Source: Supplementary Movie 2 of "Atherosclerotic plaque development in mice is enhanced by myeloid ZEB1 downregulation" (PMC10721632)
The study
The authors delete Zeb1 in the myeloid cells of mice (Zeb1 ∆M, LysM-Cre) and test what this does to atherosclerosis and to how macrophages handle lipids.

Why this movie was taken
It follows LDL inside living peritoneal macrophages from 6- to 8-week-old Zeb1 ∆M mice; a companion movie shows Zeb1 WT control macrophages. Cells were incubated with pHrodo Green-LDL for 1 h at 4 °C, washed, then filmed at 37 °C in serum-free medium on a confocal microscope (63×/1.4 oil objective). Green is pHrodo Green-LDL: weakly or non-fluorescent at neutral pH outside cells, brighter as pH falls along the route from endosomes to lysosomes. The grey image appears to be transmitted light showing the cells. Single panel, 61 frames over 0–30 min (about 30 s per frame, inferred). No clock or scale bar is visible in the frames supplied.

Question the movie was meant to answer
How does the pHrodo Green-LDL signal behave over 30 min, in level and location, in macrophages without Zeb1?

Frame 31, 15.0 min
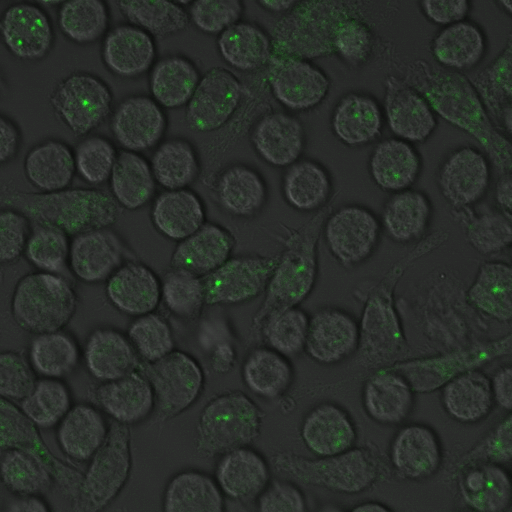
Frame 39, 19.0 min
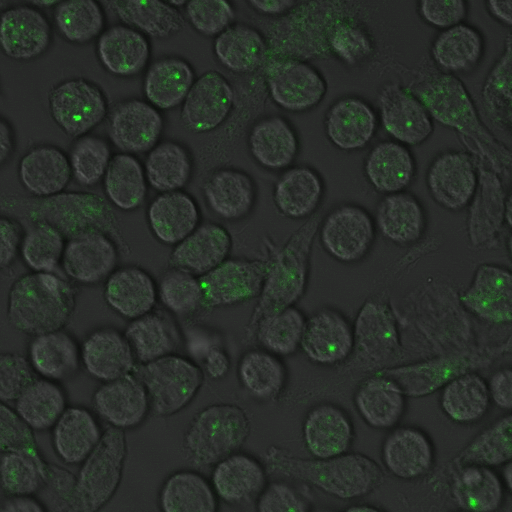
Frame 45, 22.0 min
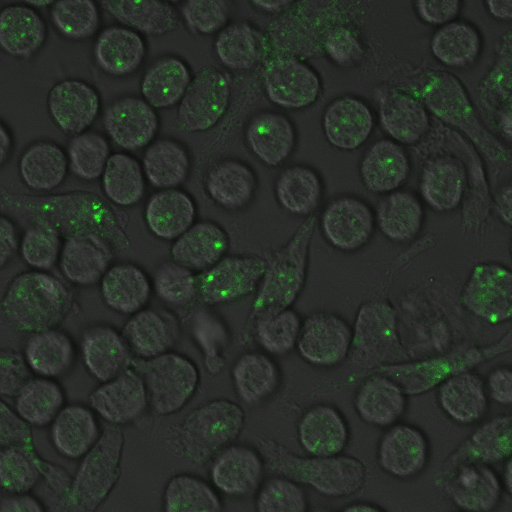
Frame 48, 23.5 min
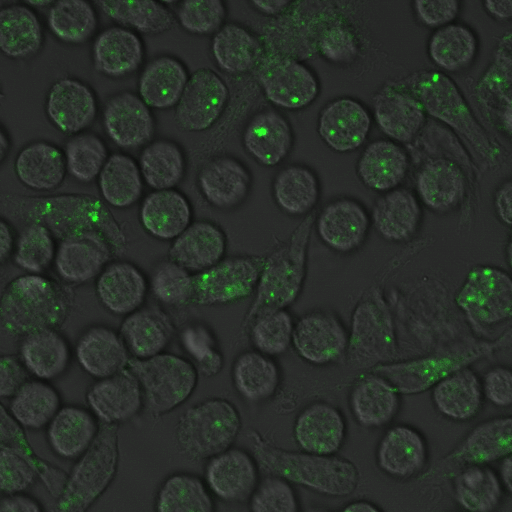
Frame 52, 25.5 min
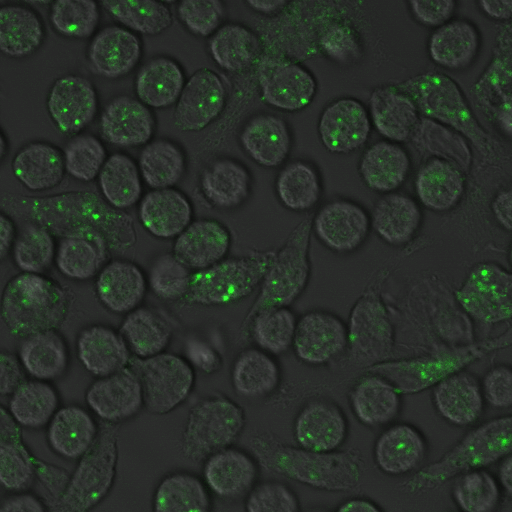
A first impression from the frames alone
A punctum parked at one side of a cell for about 10 min is replaced within about 1 min by one parked at the opposite side. Frames: from 14.5 to 24.5 min this otherwise poorly labelled cell keeps one LDL punctum at nearly the same place on one side, with brief dimming. By 25.5 min that spot is gone and a strong punctum sits at the opposite margin, where it stays to 30 min. The cell itself barely shifts. The notes mention only an early dimming of this spot. Inference: a docked vesicle was released, crossed most of the cell and re-docked, or a second vesicle arrived as the first left; the 24.5 min panel may hold a spot on both sides, which would favour exchange. Motor transport is known to be fast enough to cross a cell in under a minute. Long parking followed by an abrupt switch differs from the continual flicker elsewhere and suggests specific holding sites.

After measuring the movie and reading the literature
Two LDL spots, not one crossing the cell
An LDL-filled spot that seemed to jump across one macrophage is really two spots, visible together for about three minutes before one vanished; why it vanished cannot be told from this single-plane movie.

First, what cannot be settled: why the right-hand spot vanished. That needs z-stacks, faster frames and a pH-insensitive label. What can be settled is whether one vesicle crossed the cell. It did not.

The right-hand spot is present in 21 of 21 frames from 30 to 50 and absent from 51 on. A strong left-hand spot is there from 51 to 61. But the left spot is already detected in 7 of 7 frames from 44 to 50, some 30 pixels away, while the right one stays bright. Two spots seen together for three minutes cannot be one that later travels between the two places. The impression of a swap came from sparse stills; the spots themselves are real.

The left spot first appears broad and dim, then compact and bright. This fits a vesicle entering the imaged slice. Its total light also more than doubled, so growing acidity or fusion may contribute. The right spot had two earlier broad, dim frames, 36 and 40, that look like brief defocus.

I had inferred that the right spot then drifted out of the slice. A further test went partly against this: in its last five frames it stayed sharp, with widths of 1.74-1.93 pixels. A slow axial exit is therefore not supported. A fast exit between frames remains the simplest reading, at about 60%. The field as a whole stayed in focus. Fusion with the left spot, or loss of acidity in place, remain possible at about 15% each. The left spot gained light at frame 51 but lost it at 52-53, and no spreading flash was seen.

The coincidence in time is not unusual. A neighbouring spot brightens at least 1.5-fold in 113 of 377 ordinary bright track-frames, and in 1 of 6 abrupt ends, this one. Abrupt ends occur in 6 of 53 bright tracks here, and in 1 of 17 in the wild-type movie once two caused by a focus loss are set aside. One wild-type cell shows two opposite spots, one rising while the other dims, but the dimming spot recovers. So it is not a clean repeat. With one movie per genotype no Zeb1 effect can be judged, and with one visit per site, holding sites are untested.

The source paper reports only total fluorescence; Supplementary Fig. S4 does not show this experiment. Endosomes that rest and then leave suddenly are well described, most closely in PMC3167862, with pausing and tethering in PMC8774281, PMC12937800 and PMC8316374. Nothing new is established.

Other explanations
(1) One vesicle crossed and re-docked: refuted by coexistence in 7 of 7 frames; about 1%. (2) Right vesicle fused with the already present left one at 50->51: left signal rises 2678 to 4827 as the right loses 3844, but falls to 3923 and 2885 at frames 52-53, then reaches about 6000 from 55; no intermediate at 30 s; about 15%. (3) Loss of fluorescence in place by exocytosis or neutralisation: the sharp, unbroadened last frame permits it; no spreading flash, nearby haze 19-22 before and 23-28 after; about 15%. (4) In-plane run to another place in the cell or break-up: a one-frame spot at the cell's upper right in frame 53 might be it; the right-part sum falls 5107 to 2508 at frame 51, then is 3947 and 3902 at 52-53, which may be the same vesicle or haze; about 9%. (5) Whole-field focus jump, splice or duplicates: excluded. (6) Left spot belongs to the rounded neighbour: unlikely by eye. (7) Specific holding sites: one visit per site in one cell, so untested; long-lived spots are common (53 bright tracks of at least 8 frames).

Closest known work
Nearest: PMC3167862 (opened, passages): endosomes switch between runs and stationary rests, with rare fast long excursions; same stop-and-go behaviour, but Rab5 early endosomes in HeLaM/RPE at 28 frames/s. PMC8774281 (opened, passages): lysosomes stop and go, pausing at microtubule crossings, organelles and actin; not LDL in primary macrophages. PMC12937800 (opened, passages): pause durations vary more than 50-fold; different cells. PMC8316374 (opened, passages): SNX19-ER tethering; confined, static and directed endolysosomes. PMC4813320 (opened, passages): acidified surface-connected compartments around aggregated LDL; bears only on rival 3. Left as new: nothing established. The specific event (one of two LDL spots lost within 30 s in one macrophage) is unreported in what I read but n = 1.

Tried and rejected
Transit streak in drift-corrected kymograph: none. Spliced or duplicate frames: none. Whole-field focus jump at 50->51: rejected, WT frame 45 as positive control. Progressive defocus of the right spot before loss: tested, came out against my own reading. Excess of neighbour brightening at abrupt ends: 1 of 6 against 113 of 377, no excess. WT round cell as a clean repeat of the swap: withdrawn, its dimming spot recovers. Conservation of summed green: 8276 at frame 50, 7356 at 51, 6857-8977 to 56; inconclusive, and later frames reach 13,000-15,000, probably from the bright spindle neighbour in the box. First track census double-counted; replaced by a one-to-one linker. My earlier label 'artefact' is withdrawn: the spots are real; only the jump is an impression from sparse stills.

